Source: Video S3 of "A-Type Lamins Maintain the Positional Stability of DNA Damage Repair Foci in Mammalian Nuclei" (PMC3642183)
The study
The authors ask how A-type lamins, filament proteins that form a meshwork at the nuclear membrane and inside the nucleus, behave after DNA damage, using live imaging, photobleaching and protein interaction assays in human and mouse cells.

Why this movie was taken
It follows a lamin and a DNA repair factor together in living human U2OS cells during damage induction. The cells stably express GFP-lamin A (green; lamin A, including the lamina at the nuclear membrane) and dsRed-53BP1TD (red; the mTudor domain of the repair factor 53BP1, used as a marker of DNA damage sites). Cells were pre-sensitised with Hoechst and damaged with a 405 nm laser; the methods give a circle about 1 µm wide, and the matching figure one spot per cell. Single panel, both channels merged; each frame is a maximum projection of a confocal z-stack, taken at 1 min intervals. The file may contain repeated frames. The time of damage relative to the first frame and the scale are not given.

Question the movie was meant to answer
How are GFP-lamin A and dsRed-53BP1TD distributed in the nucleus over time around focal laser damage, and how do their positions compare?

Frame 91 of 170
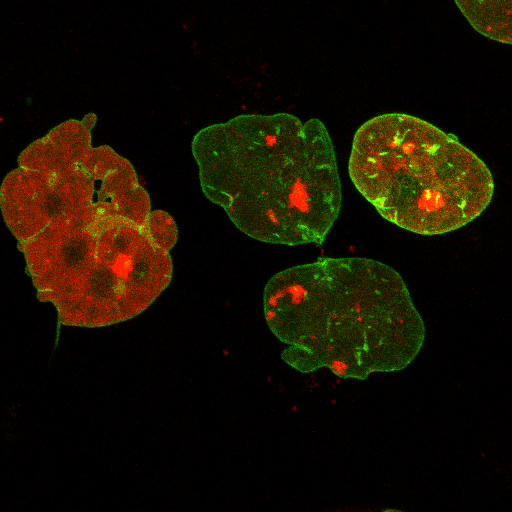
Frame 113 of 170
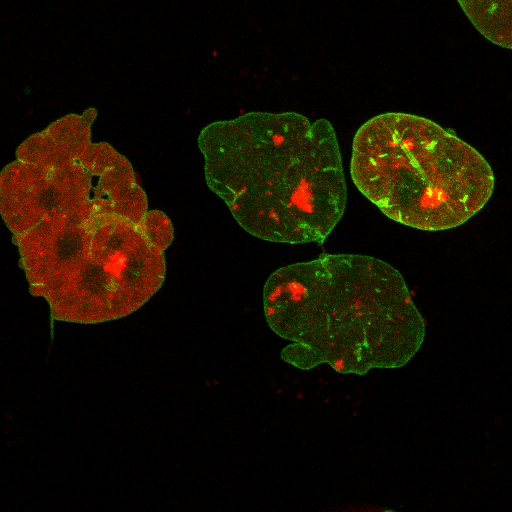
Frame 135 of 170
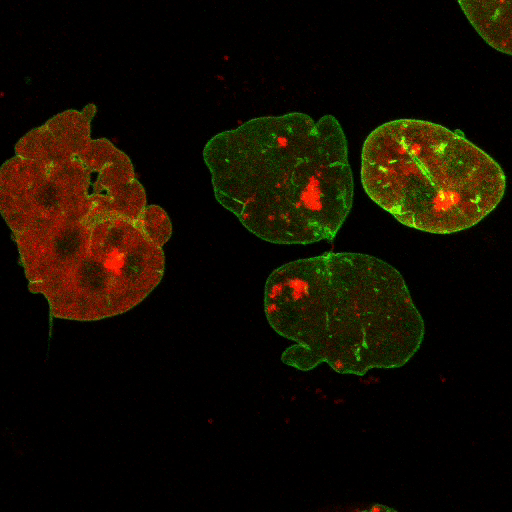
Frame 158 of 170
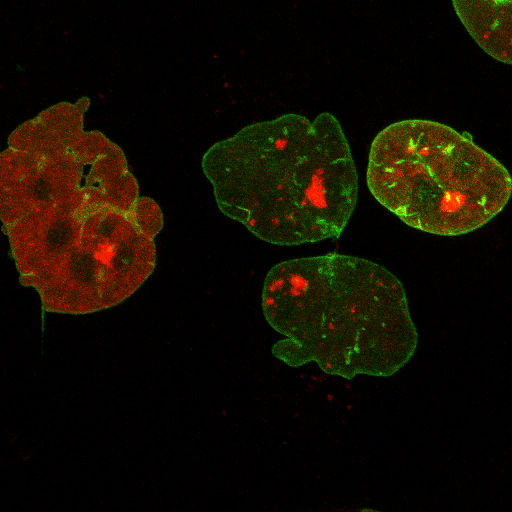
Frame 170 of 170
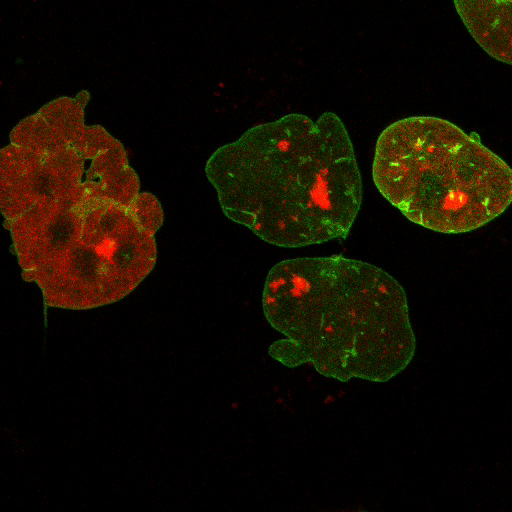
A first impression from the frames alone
The transient lamin band lines up with two 53BP1 foci. Seen: one end of the band lies at a minor 53BP1 focus already present in frame 1, and the band runs to the laser focus. It keeps this alignment while the nucleus drifts. Established: later work describes microtubule-driven nuclear envelope tubules that contact double-strand breaks. Inference: this could be one such contact, formed long after damage. A chance alignment in projection is a strong alternative, because a thinner line seemed to continue past the laser focus and both foci outlast the band.

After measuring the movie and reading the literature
A passing nuclear crease crosses two repair spots
In one cell nucleus, a crease in the nuclear envelope appears for about 40 minutes and seems to join two DNA repair spots, but it runs on past both, slides past the smaller one, and is missing from the one published optical slice that shows the main spot, so the line-up is most likely overlap in a flattened image.

What could not be tested comes first. There are no z-stacks, no undamaged cells and no microtubule marker, so contact and cause are untested. The one substitute count came out mildly against pure chance: in Video S4 (one cell), 7 of 24 ends of detected creases lie within 5 px of a repair focus, against 3.0 expected, and 1 of 12 creases has both ends near foci. Four of the seven come from one crease seen repeatedly.

The band is real, in 1 of 4 whole nuclei here. After duplicates were set aside and the nucleus registered, its lamin signal rises over about three minutes at frames 91-94, lasts about 40 minutes and drops within one interval at frame 159. It is also in Video S2, the same recording.

It does not end at the two foci. A thinner line continues beyond the laser focus nearly to the nuclear rim, and the upper end passes the small focus into an older lamin aggregate. The band overlaps only the edge of the small focus and slides about 0.65 µm past it, from 4.3 to 8.8 px off centre. The small focus does not follow, and the spacing between foci is unchanged during the band. At this orientation 30% of randomly placed lines touch the laser focus plus another; at random orientations 9% do, and 3% touch this exact pair. One nucleus cannot settle that.

The source figure gives some height information. At 60 min Fig 1B shows the band in the projection but not in the green slice, while the red slice shows the laser focus. So, in one nucleus at one time, the band is outside a plane where that focus is bright. A tall focus could still reach it, and the small focus's height is unknown.

The nucleus loses about 2% of its area as the band appears, but remains small after the band goes. That fits buckling at onset and does not explain the loss. A change in imaged height may contribute; the two neighbours measured show no jump at frames 94 or 159, though one dips at 92.

The paper prints the crease without comment in the text I read. The nearest paper opened, PMC13650492, describes transient, reversible nuclear wrinkles linked to compression and not increased by etoposide. PMC12174318 ties invaginations to break mobility.

My reading is an ordinary envelope crease overlapping foci in projection (about 80%); contact is about 10%. The original z-stacks would decide.

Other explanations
1. Envelope tubule or fold contacting breaks (either focus), about 10%. For: crosses the laser focus, overlaps the small focus early, random lines hit this exact pair in 2.8%, S4 ends near foci more often than expected (7 of 24 against 3.0). Against: absent from the slice showing the laser focus, runs past both foci, slides past the small focus, spacing unchanged. No microtubule marker; mechanism untested.
2. Crease present throughout and made visible only by a change of imaged height, about 9%. For: weak anticorrelation with other lamin specks (r -0.2 to -0.4 in 4 of 8 features, the other 4 between -0.1 and 0.3), dip at f149, loss in one interval, outline unchanged at f158-159. Against: no common jump in the two neighbours measured at f94 or f159, although the bottom one is low at f92 (4th percentile); the left nucleus failed.
3. Splice or compression artefact, under 1%: band also in S2 and Fig 1B.

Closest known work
PMC13650492 (opened), nearest: lamin B1 projections show nuclear wrinkles appearing transiently as neighbours compress the cell, reversible, not increased by etoposide. Same: transient reversible crease. Differs: MCF10A/RPE1, lamin B1, no laser focus or foci alignment. Left as new: only the overlap of one crease with two foci, which is not shown to be contact.
PMC12174318 (opened): microtubule-dependent invaginations and 53BP1 focus mobility in PARP-inhibited BRCA1-deficient mouse cells. Differs: no single crease crossing laser foci.
PMC13751303 (opened): damage-induced transient nuclear shape fluctuations; cites break-capturing envelope tubules and saw none induced by cisplatin. Differs: outline fluctuations, not a long crease.
The break-capturing tubule paper itself (from memory Shokrollahi et al. 2024) was not found and not read.

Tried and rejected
First segmentation merged nuclei; area redone at fixed threshold, then at a threshold scaled to each frame because bleaching could shrink a fixed one; the onset drop fell from about 3% to about 2%. A fixed-axis tail measure failed because the tail lies 4-8 px off axis; a peak-seeking one found it. The neighbouring small focus correlates with the band (r=-0.91) and the laser focus weakly (r=-0.74, slope -0.29): both move opposite to the band; registration uses lamin signal and may be biased by the band, so I rely on the within-frame distance instead. Left-nucleus step test failed. My first by-eye claim that later S4 creases lack any focus was too strong: 2 of their ends lie within 5 px of one. S4 segments at different frames are repeats, so no p-value is given.

